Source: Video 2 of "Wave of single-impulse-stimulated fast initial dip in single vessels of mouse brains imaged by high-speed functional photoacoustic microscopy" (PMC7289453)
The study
The authors built a dual-wavelength (532 and 558 nm) label-free photoacoustic microscope and imaged vessels in the somatosensory cortex of anaesthetised female Swiss Webster mice, through thinned skull, after one brief electrical pulse to a forepaw.

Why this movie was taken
It maps oxygen saturation (sO2) and total haemoglobin (HbT) in single vessels after one 40-ms, about 2-mA pulse; time zero is the start of the pulse. Contralateral stimulation is likely, but the caption does not say. Grey shows vessel structure (normalised photoacoustic amplitude). Top: sO2 response, with blue for the trough and red for the peak of the change. Bottom: HbT response in the same field, with red for the peak. Colour marks timing in each vessel. Volumes were recorded at 6 Hz (about 0.17 s apart); the clock is printed in seconds. The last usable frame reads 0.17 s, so the clip may loop. Scale bar 50 µm. Vessel types are not labelled.

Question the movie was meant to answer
Do sO2 and HbT change in individual cortical vessels after a single brief stimulus and, if so, when and where?

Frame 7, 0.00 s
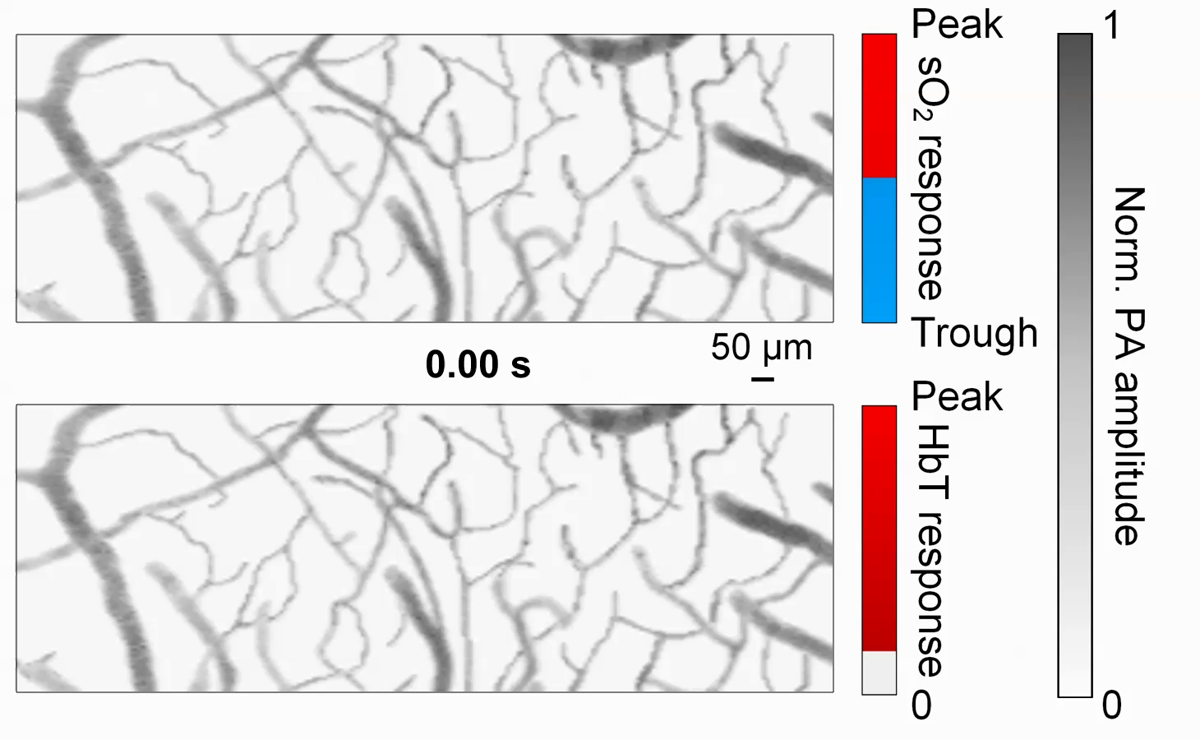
The somatosensory cortex lies at rest as the forepaw pulse begins, and its vessels show neither an sO2 nor an HbT response. Haemoglobin inside red cells provides the contrast, so each vessel is drawn by the blood it carries, and neurons, astrocytes and vessel walls stay unseen. A few broad trunks, about 40 to 55 µm wide, are probably pial vessels. Structure alone does not type them, but a companion recording of this field gives their resting sO2: near 1.0 in the curved trunk and the two thick right-hand trunks, which are therefore arterial, and about 0.64 in the left trunk and the large central one, which are venous. Between them runs a mesh of fine, branching vessels with sO2 values in between, many probably capillaries, where most oxygen passes into tissue.

In other work, a paw stimulus reaches the cortex within tens of milliseconds. Active neurons then consume more oxygen, while neuronal and astrocytic signals relax arteriolar smooth muscle and perhaps pericytes. Inflow usually rises over about a second and exceeds demand, raising sO2. HbT rises as vessels dilate or carry more red cells. Whether sO2 dips first, because consumption outruns supply, is debated.

Measuring both variables in single vessels can help separate extraction from blood supply: falling sO2 with steady HbT would favour extraction. For now no vessel is marked at a trough or peak, as expected before sensory input could alter blood oxygen or volume.

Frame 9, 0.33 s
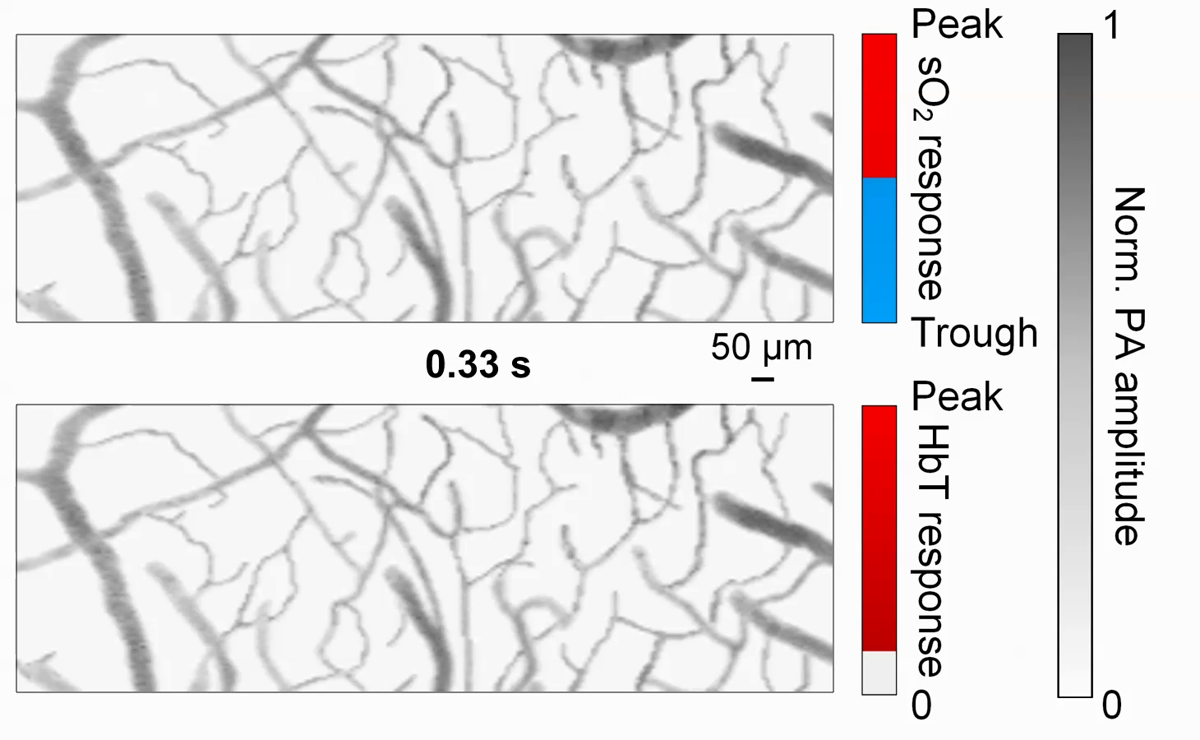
A third of a second after the pulse began, haemoglobin in the fine vessels is probably already losing oxygen, although none of them is marked at an sO2 or HbT extreme. In a companion sO2 recording of this field, most of the fine network, nearly three fifths of all visible vessel length, is below its resting oxygenation by this moment, and one sampled vessel has fallen from about 0.81 to 0.77. No vessel is marked here because none has reached its minimum.

The 40-ms pulse is long over. In rats, contralateral forepaw pulses excite the cortex within about 10 to 16 ms (PMC3400596), so the neurons have probably fired and their mitochondria are burning more oxygen as ion gradients are restored. Supply lags, since nearby neurons and astrocytes must release vasodilators and smooth muscle must then relax, which usually takes several tenths of a second. The unchanged vessel outlines do not rule out slight dilation, because the grey structure may be a fixed reference image.

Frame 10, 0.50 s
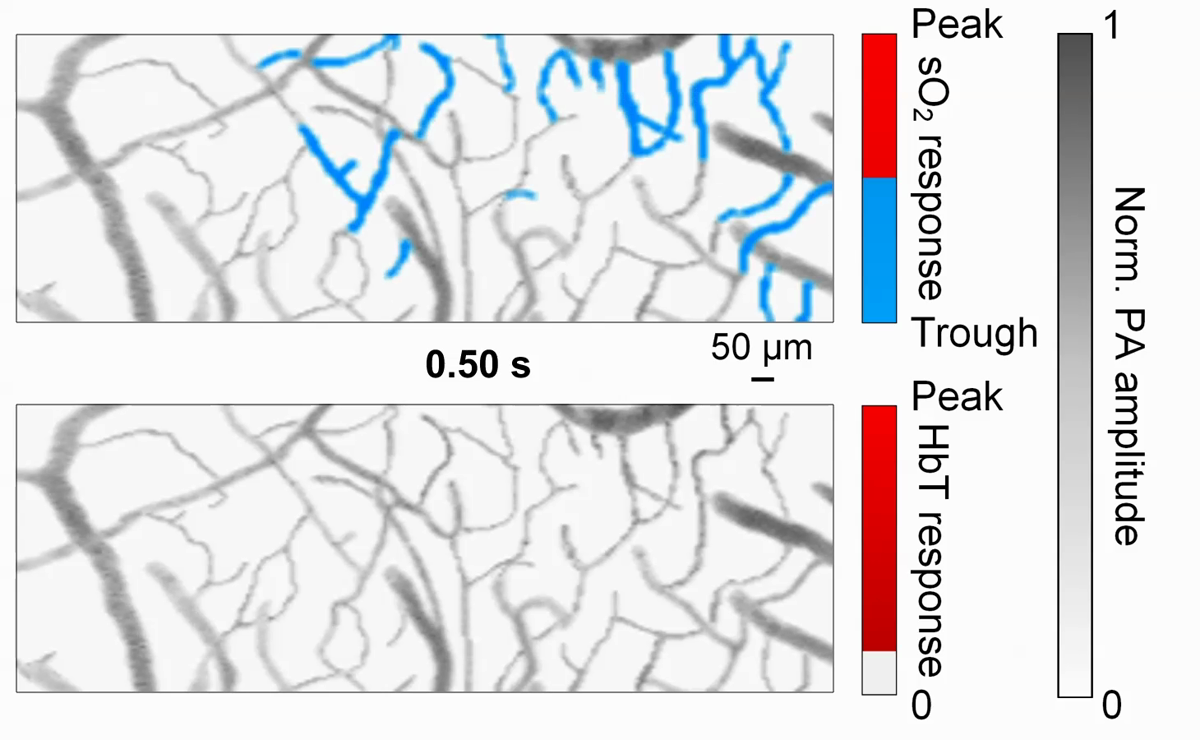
Oxygen is now leaving haemoglobin faster than fresh blood replaces it, and the first vessels reach their lowest sO2 on the arterial side of the network. Between 0.33 and 0.50 s about 4 mm of vessel is marked at a trough, mostly branches of the curved and neighbouring arterial trunks, while no vessel shows an HbT response. In a companion sO2 recording of this field these branches rest at a median sO2 of about 0.96, so many are probably arterioles or arterial-side capillaries.

The patchy marking does not mean that other fine vessels are unresponsive. The companion recording shows nearly the whole fine network below resting sO2 at this moment; unmarked branches have not yet reached their minimum. One sampled vessel falls from about 0.81 to 0.75.

The dip without an HbT peak favours extraction: active neurons and their mitochondria probably lower tissue oxygen, steepening the gradient that pulls oxygen out of passing red cells, perhaps even through arteriolar walls. Slower red-cell transit could also lower sO2, and flow is not measured. The HbT scale marks only increases, so a fall would be missed; this matters because one study found the early dip dominated by falling HbT (PMC10248142). The broad trunks show no dip; arterial ones carry blood that has not yet met the active tissue.

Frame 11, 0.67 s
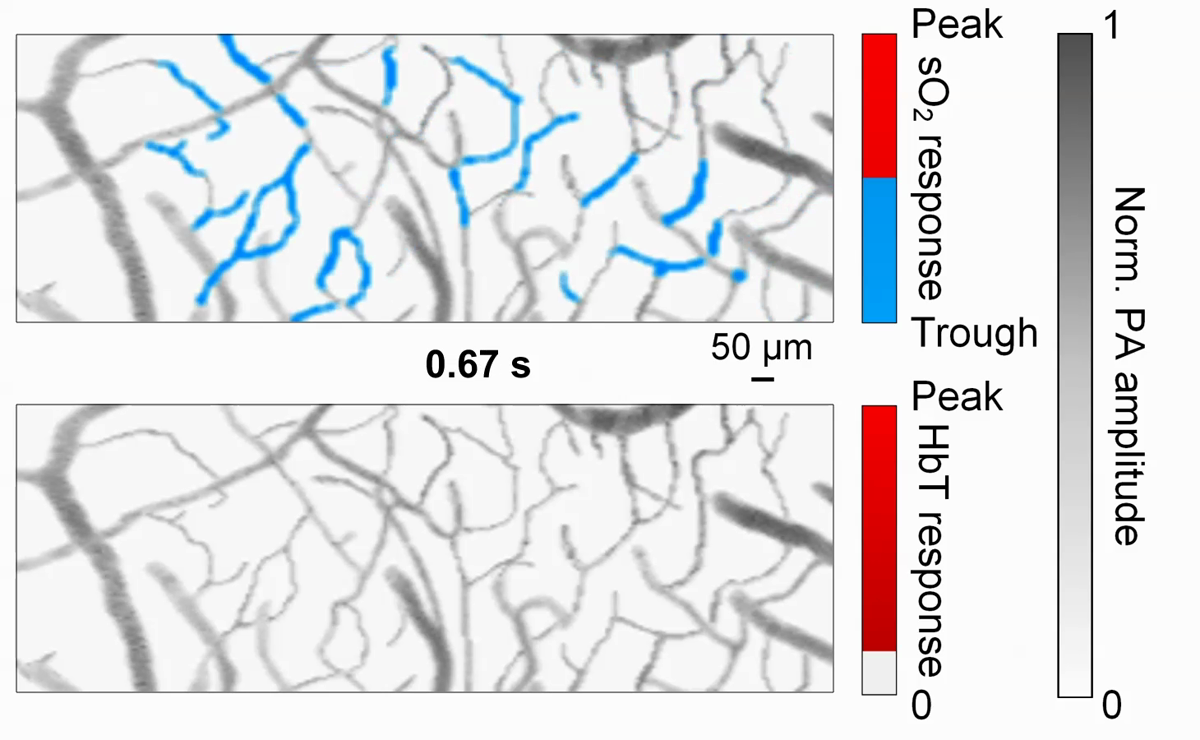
The sO2 trough now reaches a second set of fine vessels. By 0.67 s the branches marked at 0.50 s have lost their mark, and many newly marked segments continue directly from them, including branches farther from the curved arterial trunk. The newly marked vessels rest at a lower sO2 in a companion recording of this field, median about 0.84 against 0.96 for the first set, so the minimum is passing from the arterial side into the capillary bed. The mark shows when each vessel reaches its minimum: the companion recording has both sets below resting sO2 throughout this interval.

Red cells that have given up extra oxygen may carry the dip downstream; capillary speeds known from other work, roughly 0.5 to 1 mm/s, would cover about 80 to 170 µm in this interval. About half of the marked stretches are no longer than that, but several connected stretches exceed 250 µm, so carriage alone is unlikely to set the timing. Extraction beginning almost everywhere at once, with supply catching up sooner in the first branches, would give the same order. Flow direction is not shown directly.

Vessels past their trough are not back at baseline. HbT remains unmarked, so blood volume has shown no detected peak.

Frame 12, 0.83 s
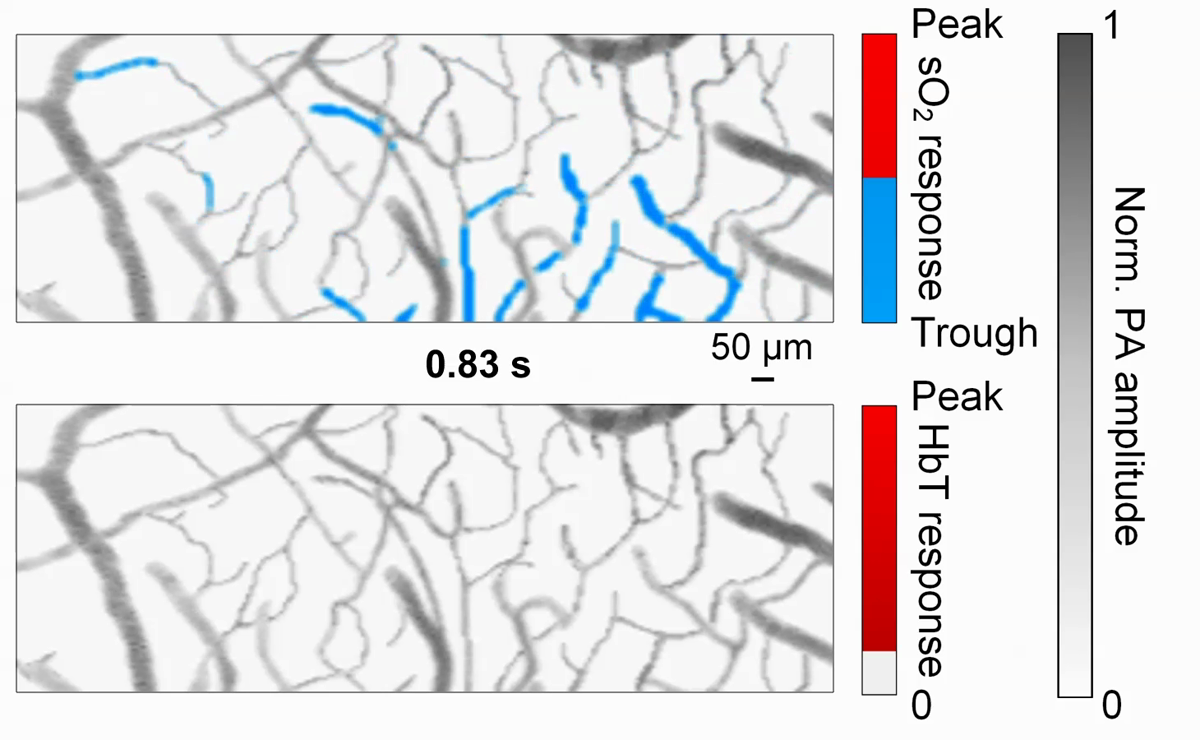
The sO2 trough now reaches a third set of vessels, some of them wider, suggesting that oxygen-poor blood is collecting toward small venules. Near the field's centre, two branches that troughed at 0.67 s lead to one junction, where a connecting link and the vessel below now reach their minimum. A thicker vessel joined by earlier-troughing branches is also marked, as is a fine branch running up to a broad trunk. This converging order strengthens the idea that red cells carry the dip downstream.

Carriage may not be the whole story: some newly marked stretches exceed 200 µm, long for capillary flow in one interval, and the thicker vessel is marked beyond its visible tributaries. Faster venular flow, inflow from depth or local extraction could contribute.

Fewer vessels reach a trough now, mostly in one part of the field, so the wave of minima may be ending. No sO2 peak or HbT rise is marked, leaving no detected sign yet of an overshooting blood supply.

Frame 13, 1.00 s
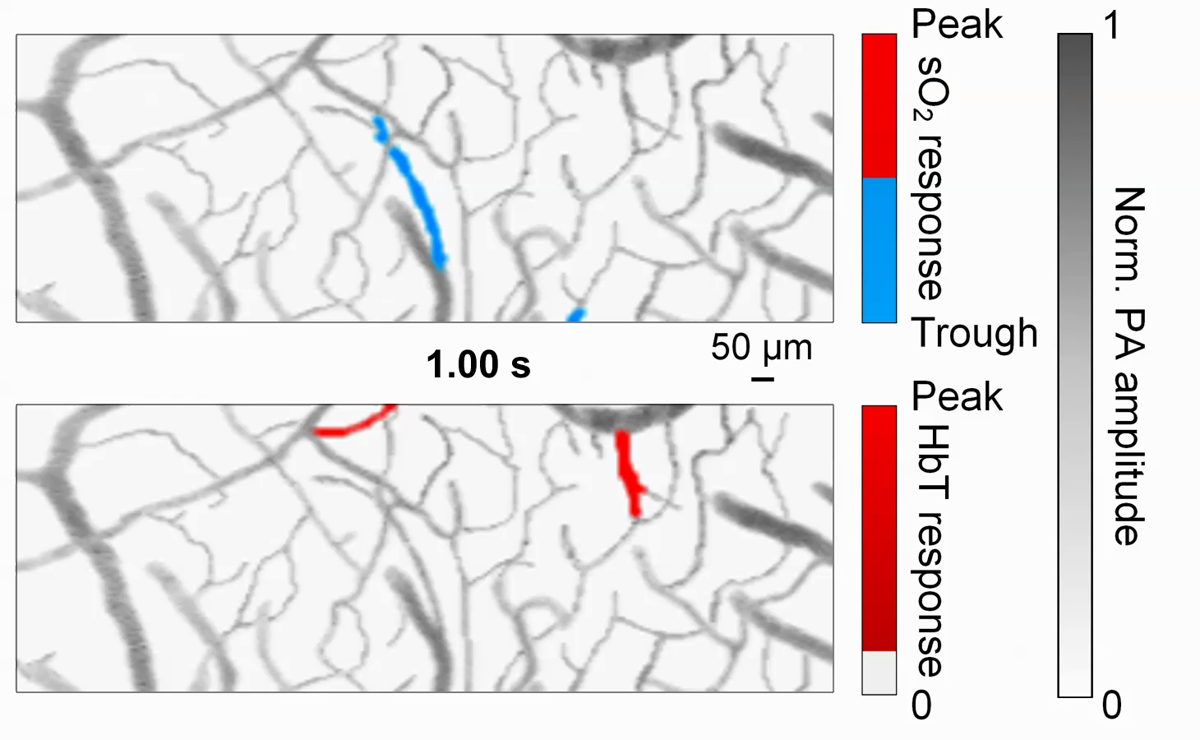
Blood supply has now reached its first volume peaks while the last vessels pass their oxygen minimum. Two vessels are marked for an HbT peak for the first time. One leaves the curved arterial trunk and the other branches near an arterial trunk junction. In a companion recording of this field they rest at sO2 of about 1.0 and 0.94, so they are probably small arterioles relaxing and filling with more red cells, and the roughly one-second delay fits smooth-muscle dilation in other work. Because marks show extremes, their HbT must have begun rising earlier.

The sO2 trough has narrowed mainly to one vessel, which continues from a branch that troughed at 0.83 s and runs to the large central vein, plus a short stretch downstream of another. Its resting sO2 of about 0.74 supports venular drainage. The vessel spans about 370 µm, needing roughly 2.2 mm/s if blood carried the dip, plausible for a venule but fast for a capillary.

The dip itself is not over: the companion recording still shows about two fifths of the visible vessel length below resting sO2, mostly downstream, while the first branches near the curved trunk are almost back to baseline. No sO2 peak is marked, so extra blood has not yet produced a detected overshoot.

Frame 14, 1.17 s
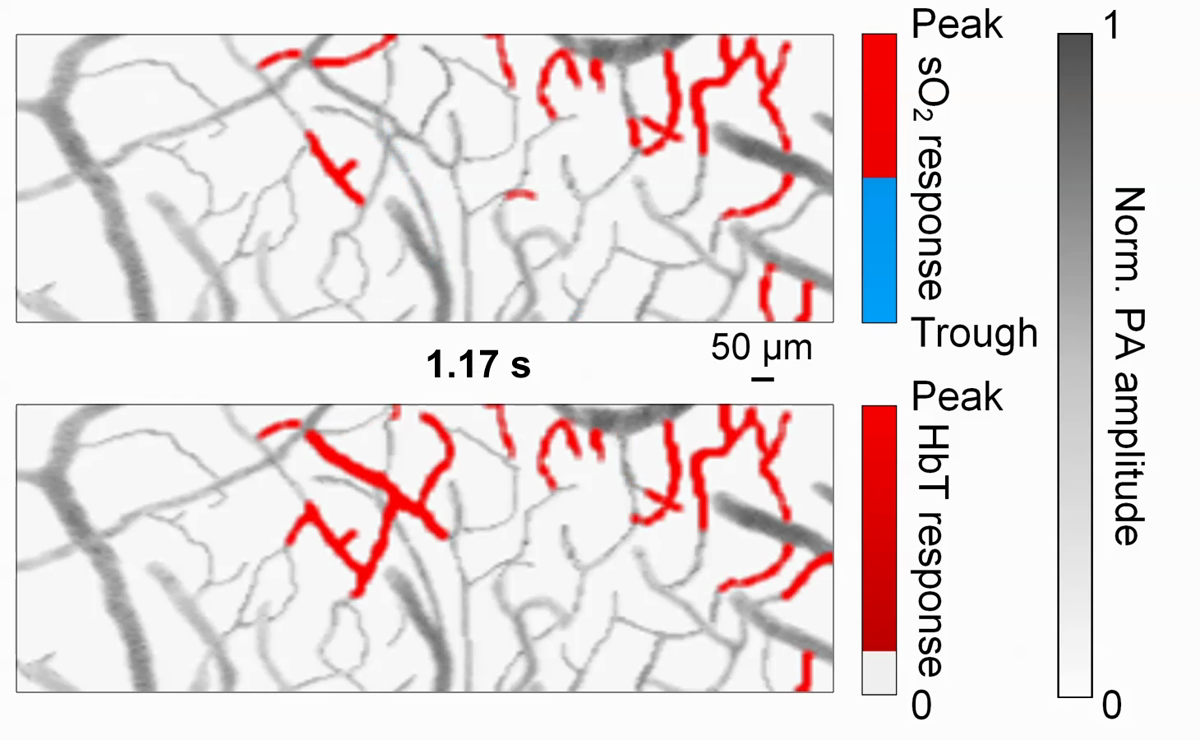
Fresh blood now appears to be reaching the fine network: many narrow vessels, probably small arterioles and arterial-side capillaries near the curved trunk and neighbouring arterial trunks, are at an sO2 peak, and no trough remains marked. Most of these peaks coincide with HbT peaks, which fits upstream dilation sending in more oxygen-rich red cells, faster than tissue extracts their oxygen. Slight capillary widening could also contribute. The recovery is still uneven: in a companion sO2 recording of this field, about a fifth of the visible vessel length overshoots now while another fifth, mostly probable venules, is still below resting sO2.

The two vessels marked for HbT at 1.00 s have lost that mark. The branch near the trunk junction and the far end of the other now peak in sO2, so volume led oxygenation there.

Wider central branches peak in HbT alone. The companion recording puts their resting sO2 at about 0.96 to 1.0, so they are probably dilating arterioles whose haemoglobin is already nearly saturated: volume can rise, but oxygenation has little room to. A few fine segments peak in sO2 alone, so the two responses are not locked together.

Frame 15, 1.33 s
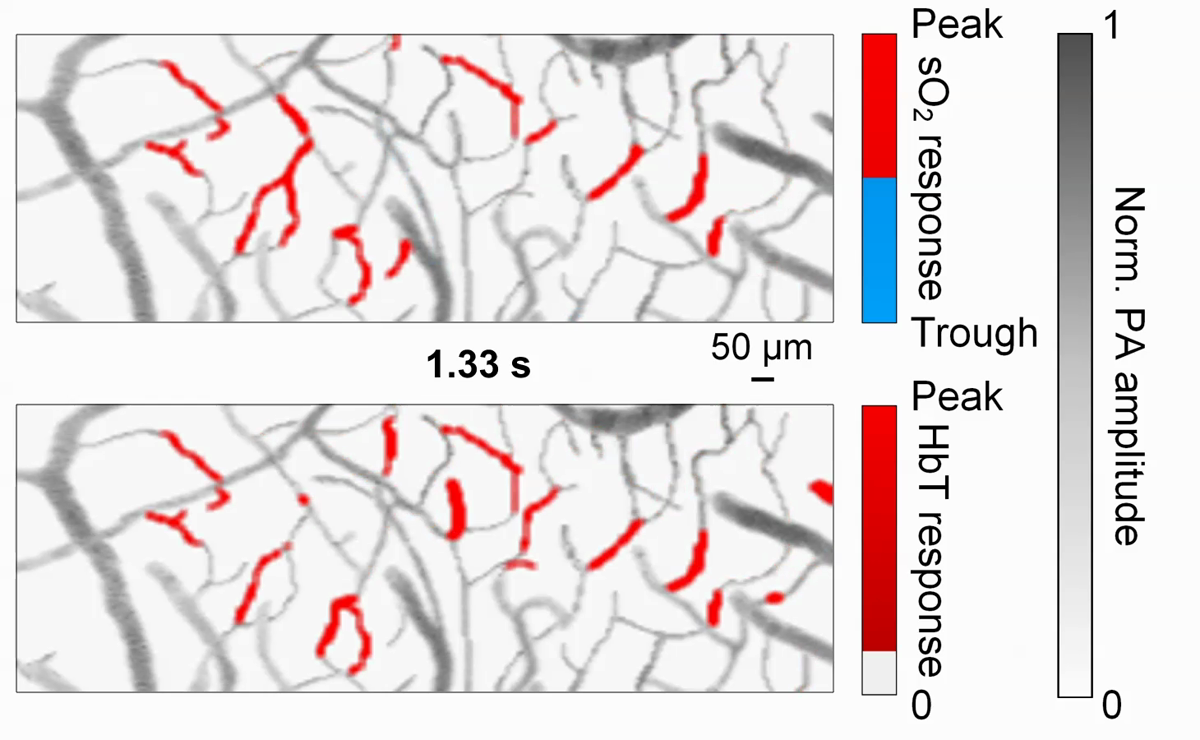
The well-oxygenated blood appears to be spreading deeper into the fine network. Vessels that peaked at 1.17 s have mostly lost their marks, and the next segments now peak in both sO2 and HbT. One directly continues a branch of the curved arterial trunk and another continues a neighbouring arteriole that enters at the field's edge; each spans about 200 µm, needing roughly 1.2 mm/s if red cells carry the peak. Like the trough, the peak moves from vessels with high resting sO2 toward vessels with lower resting sO2, although delayed local dilation could give the same order.

Timing differs between vessels. In a left-central branch, sO2 peaks one volume after HbT, as if filling precedes full replacement of oxygen-poor blood. In a short central segment HbT follows sO2 instead, perhaps because faster flow raised oxygenation before volume.

The arterial tree is still filling upstream. The central arterioles that peaked at 1.17 s have lost their HbT mark without an sO2 peak, and the next vessel beyond them now peaks in HbT alone. So does a short, thick arterial stub at the field's right edge, one of the widest vessels marked so far. Both rest at sO2 close to 1.0 in a companion recording, so dilation can add volume but hardly raise oxygenation. The largest trunks remain unmarked.

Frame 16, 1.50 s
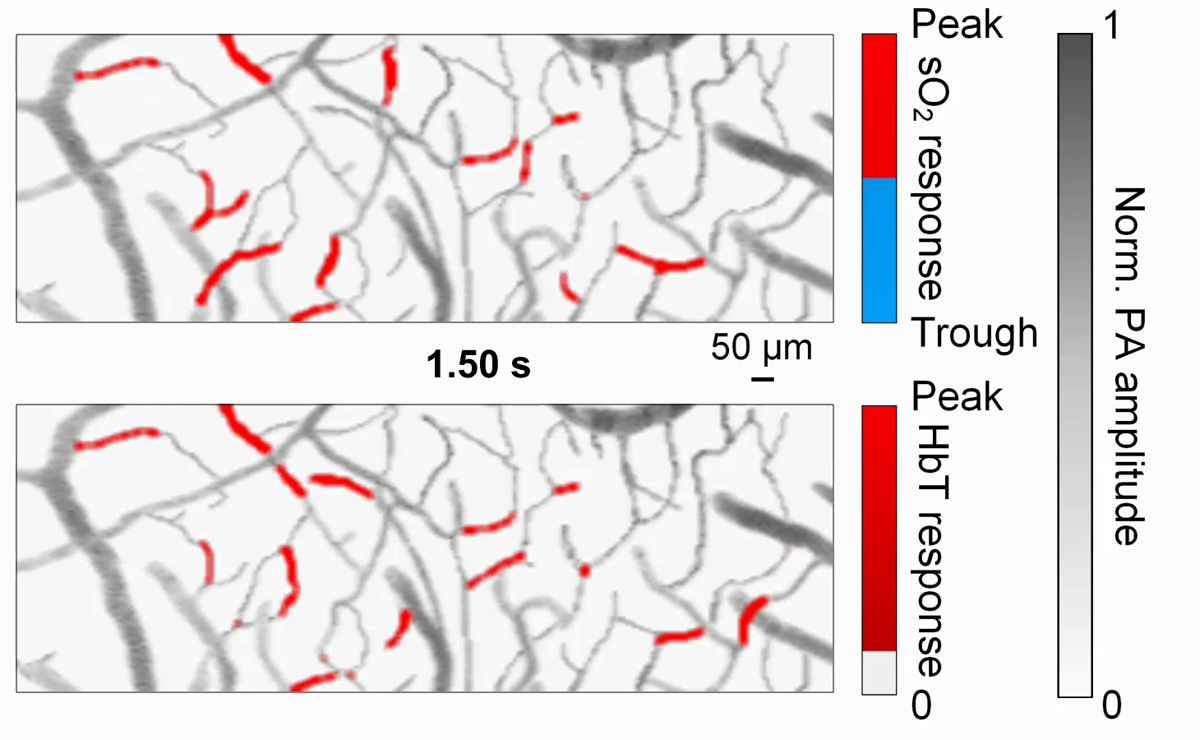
The peak of the supply response is now moving into what are probably the collecting ends of the fine network. A fine upper-left branch that peaked at 1.33 s passes its paired sO2 and HbT peak to the segment joining the broad left trunk. That order fits red cells draining into a vein, and the roughly 200-µm span would need about 1.2 mm/s. Below the curved trunk, the sO2 peak also moves one step farther away, matching the earlier outward pattern. Both sequences could instead reflect staggered local responses.

Blood volume and oxygenation remain only loosely coupled. Three short central vessels reach their sO2 peak one volume after HbT, as if filling preceded replacement by better-oxygenated blood. Elsewhere, including part of the left-central branching vessel, HbT now peaks after sO2, so that later volume rise may reflect accumulating red cells or slow widening. Broad trunks remain unmarked, and no second trough is marked.

